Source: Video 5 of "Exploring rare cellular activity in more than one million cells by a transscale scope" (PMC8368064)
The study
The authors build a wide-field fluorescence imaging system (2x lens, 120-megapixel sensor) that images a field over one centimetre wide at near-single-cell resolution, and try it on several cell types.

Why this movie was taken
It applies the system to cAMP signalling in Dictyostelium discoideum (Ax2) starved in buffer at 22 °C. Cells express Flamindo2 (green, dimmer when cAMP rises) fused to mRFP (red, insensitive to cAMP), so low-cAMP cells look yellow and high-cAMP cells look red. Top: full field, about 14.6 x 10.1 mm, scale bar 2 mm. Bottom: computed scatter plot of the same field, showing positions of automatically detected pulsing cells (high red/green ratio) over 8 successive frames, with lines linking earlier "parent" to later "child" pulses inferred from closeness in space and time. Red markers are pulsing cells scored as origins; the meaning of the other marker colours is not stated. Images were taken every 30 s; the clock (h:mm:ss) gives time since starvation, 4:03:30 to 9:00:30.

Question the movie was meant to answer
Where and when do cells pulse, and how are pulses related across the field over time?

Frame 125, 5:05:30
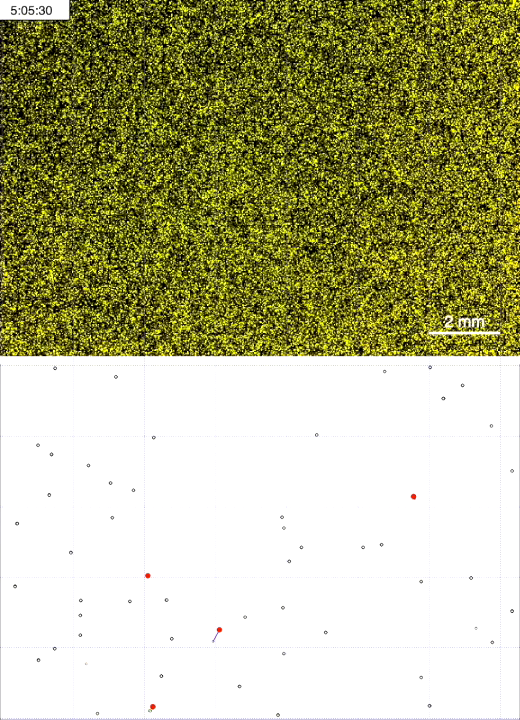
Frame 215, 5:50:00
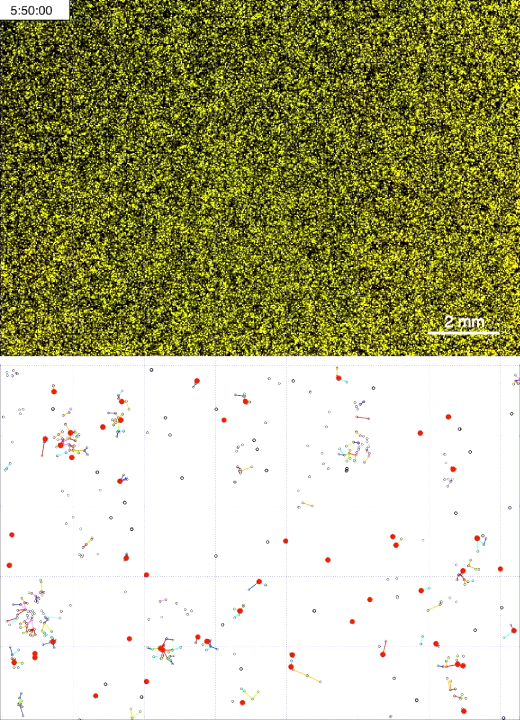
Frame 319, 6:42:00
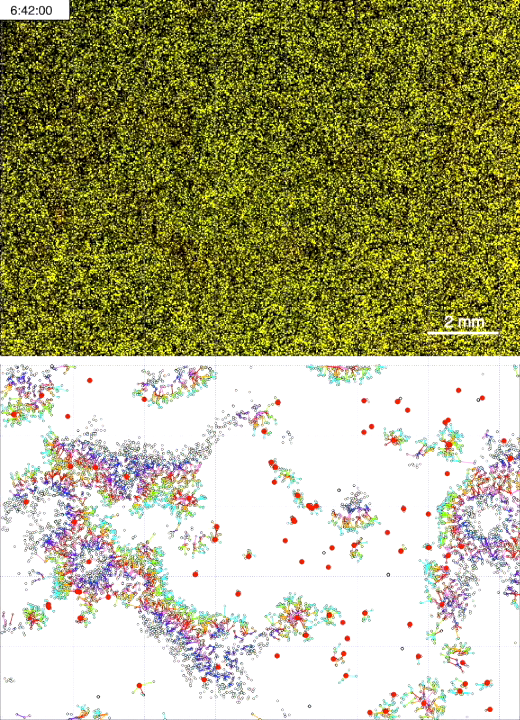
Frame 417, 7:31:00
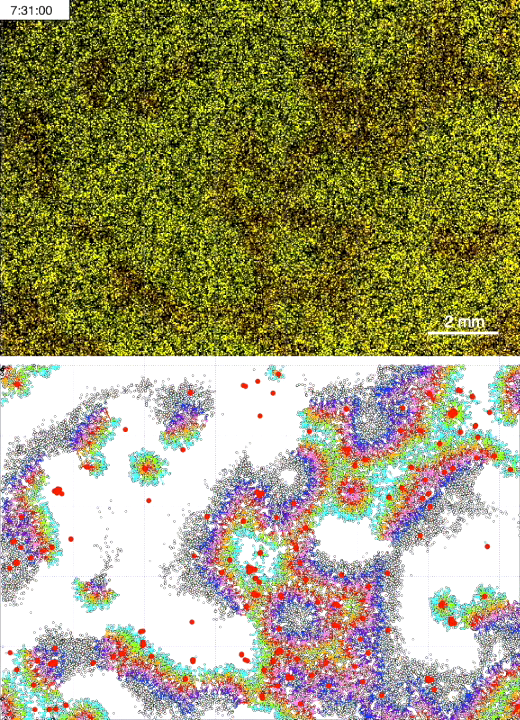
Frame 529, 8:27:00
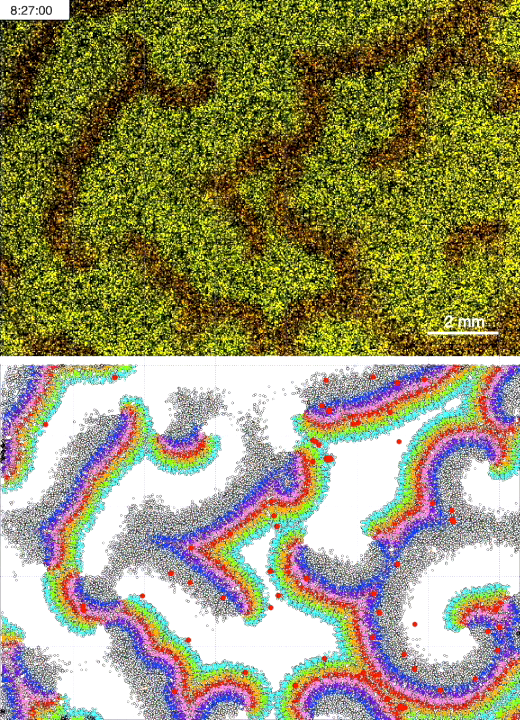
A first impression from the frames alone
A site of early isolated starbursts becomes a ring source an hour later. A compact radial burst around one scored origin is seen at 6:10, and another at nearly the same place at 6:27. Expanding targets are centred within about 0.2 to 0.3 mm of it at 7:27:30 and 7:35, with a small new burst at 7:44:30. Waves cross the region in between. This suggests spatial memory: a few cells, or a small patch, may stay more excitable through the change from local clusters to waves. It bears directly on whether rare early pulsers become later organisers, which the summary leaves unproven. With many bursts in the field, some coincidence is expected.

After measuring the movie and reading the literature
Same small patch repeatedly starts amoeba signal waves
In one recording of starving amoebae, a small patch fired ahead of its surroundings in seven of nine measured signalling cycles over about an hour and a half; wave starting points across the field also repeat from one cycle to the next more than chance predicts, but early bursts only weakly predict where waves start an hour later.

Two tests this finding needs are missing: a field-wide test against phase memory failed to run, and individual cells cannot be followed at 28 um per pixel. A third, prediction over an hour, came out weak.

Starving Dictyostelium cells pulse cAMP alone, then in clusters, then relay it as waves. Whether early clusters decide where later waves start is open here. The first reader pointed to one place, 4.2 mm from the left and 4.4 mm from the top, that burst at 6:10 and 6:27 and was a ring centre near 7:27-7:44.

The observation holds and was understated. Isolated starts lie within 0.15 mm of it in 7 of 10 cycles between 6:07 and 7:42, one of them too small to grow; in the other three the nearest start was about 0.3 mm away. The raw red/green ratio peaks there first and later outwards in 7 of 9 measured cycles. Near frame 321 a wave from elsewhere swept it. A cruder raw lead map is less impressive, never above the 79th percentile. By about 8:04 the lead is gone.

One chosen site proves little; 3 of 90 early bursts recur as often, against about 1.7 expected. Across the field, sources reappear within 0.14 mm in the next cycle more than chance in all 6 transitions counted, from 5 of 59 (1.5 expected) to 26 of 85 (3.1), also against equally recovered positions. Most sources still do not recur, and the earliest transitions lose the excess at wider radii. Lead maps correlate in all 8 adjacent cycle pairs.

Over an hour the link is weak: 10 of 269 sources at 7:16-7:44 lie within 0.14 mm of a 6:03-6:15 burst, 7.2 expected, and lead-map correlations are near 0.1.

I accept cycle-to-cycle persistence of source positions in this one recording. The cause is untested. Coarse cell density is ordinary at the site and at sources, though small clusters would be missed. Phase memory is the main rival; loss and recovery of the lead at this single site argues against it but is not decisive. The site is not an obvious later aggregation centre.

Fig. 5h plots the 6:27 burst as "new circular wave emergence"; repeats are not discussed in what I read. The companion paper was not available. Stable collective centres are known from modelling (PMC6408547), while an imaging study stresses spatially variable firing (PMC10027319). What is left as new is a measured recurrence, a case of a known idea.

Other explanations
1. Coincidence. For: the site was hand-picked, and 5 of 8 later hits within 0.22 mm is unexceptional (1.9% of random points; 3 of 90 early bursts, about 1.7 expected, p = 0.26; within 0.17 mm, 3 of 90, p = 0.02). Against: field-wide excess in 6 of 6 transitions. 0.07 as the whole explanation.

2. Phase memory: the place that fired first recovers first. For: correlation decays with lag. Against: the same-recovery null and loss then recovery of the lead at one site; at frame 338 the raw map does not confirm the recovery (-0.2). Field-wide test not run. 0.45.

3. Higher cell density makes centres. Against: red-signal density at the site is ordinary (33rd percentile raw, 55th local); sources sit at the 51st-52nd local percentile (n = 132 and 448). Clusters of 10-20 cells could be missed. 0.2, overlapping the main account.

4. A static bright, dead or entotic cell scored repeatedly as an origin. For: the detector thresholds red/green, and entotic cells look red; origin coincidences already exceed chance before clusters form. Against: the tissue-scale raw ratio spreads outwards in 7 of 9 cycles. 0.04.

5. Front geometry: an enclosed gap fires late between arriving waves. For: the later small targets lie between fronts. Against, early: at 249 and 281 the site starts 39-53 px (1.1-1.5 mm) from other activity. 0.1 for early bursts, 0.3 for 7:23-7:44.

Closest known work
Nearest opened: PMC6408547 (passages read). Model in which stable repeating centres arise where cells are denser; it cites observations that cells move in and out of a centre and that about 13 cells in 100 x 100 um can make one. Same: stable collective centres. Differs: simulation, with density as cause. Left as new: measured source recurrence with a chance comparison, and no coarse density excess, in one recording.

PMC10027319 (passages read): Flamindo2 imaging; circular waves from spontaneously firing cells, spatially variable, judged inconsistent with individual pacemakers but allowing clusters. Same: several circular sources before spirals. Differs: here source positions partly repeat.

PMC8601469 (passages read): model with pacemaking cells; no measured recurrence in the passages read.

PMC2699541, PMC4643012, PMC2034575 (search openings only): patterns predicted from cell differences. PMC6478855 (opening only): waves periodically initiated at aggregation centres.

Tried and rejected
- Clock disorder as a frame-order fault: label only.
- Density at coarse scale: no sign.
- Early isolated pulsers (5:19-5:50) as predictors: 0 of 269 later sources within 0.14 mm, 0.7-0.9 expected; only 7 early sources, so uninformative.
- Counting red markers: 4 and 9 origins at the site (96th and 99th percentile), but the marker colour is reused in the colour cycle.
- Same-cell test by sub-pixel coincidence: short-range excess (g about 40-114 below 20 um at the next cycle), but static false detections and reused colour may contribute, and an excess exists before clusters form. Three origins at the site (frames 297, 356, 376) agree within about 0.7 px in y and 0.2 px in x at most; suggestive only. A stricter marker tracker kept only 2 origins in the 249-438 period, frames 249 and 376, 0.12 mm apart.
- Field-wide reset/partial-correlation test: failed, not rerun.
- Later aggregation centre at the site: not seen by eye.

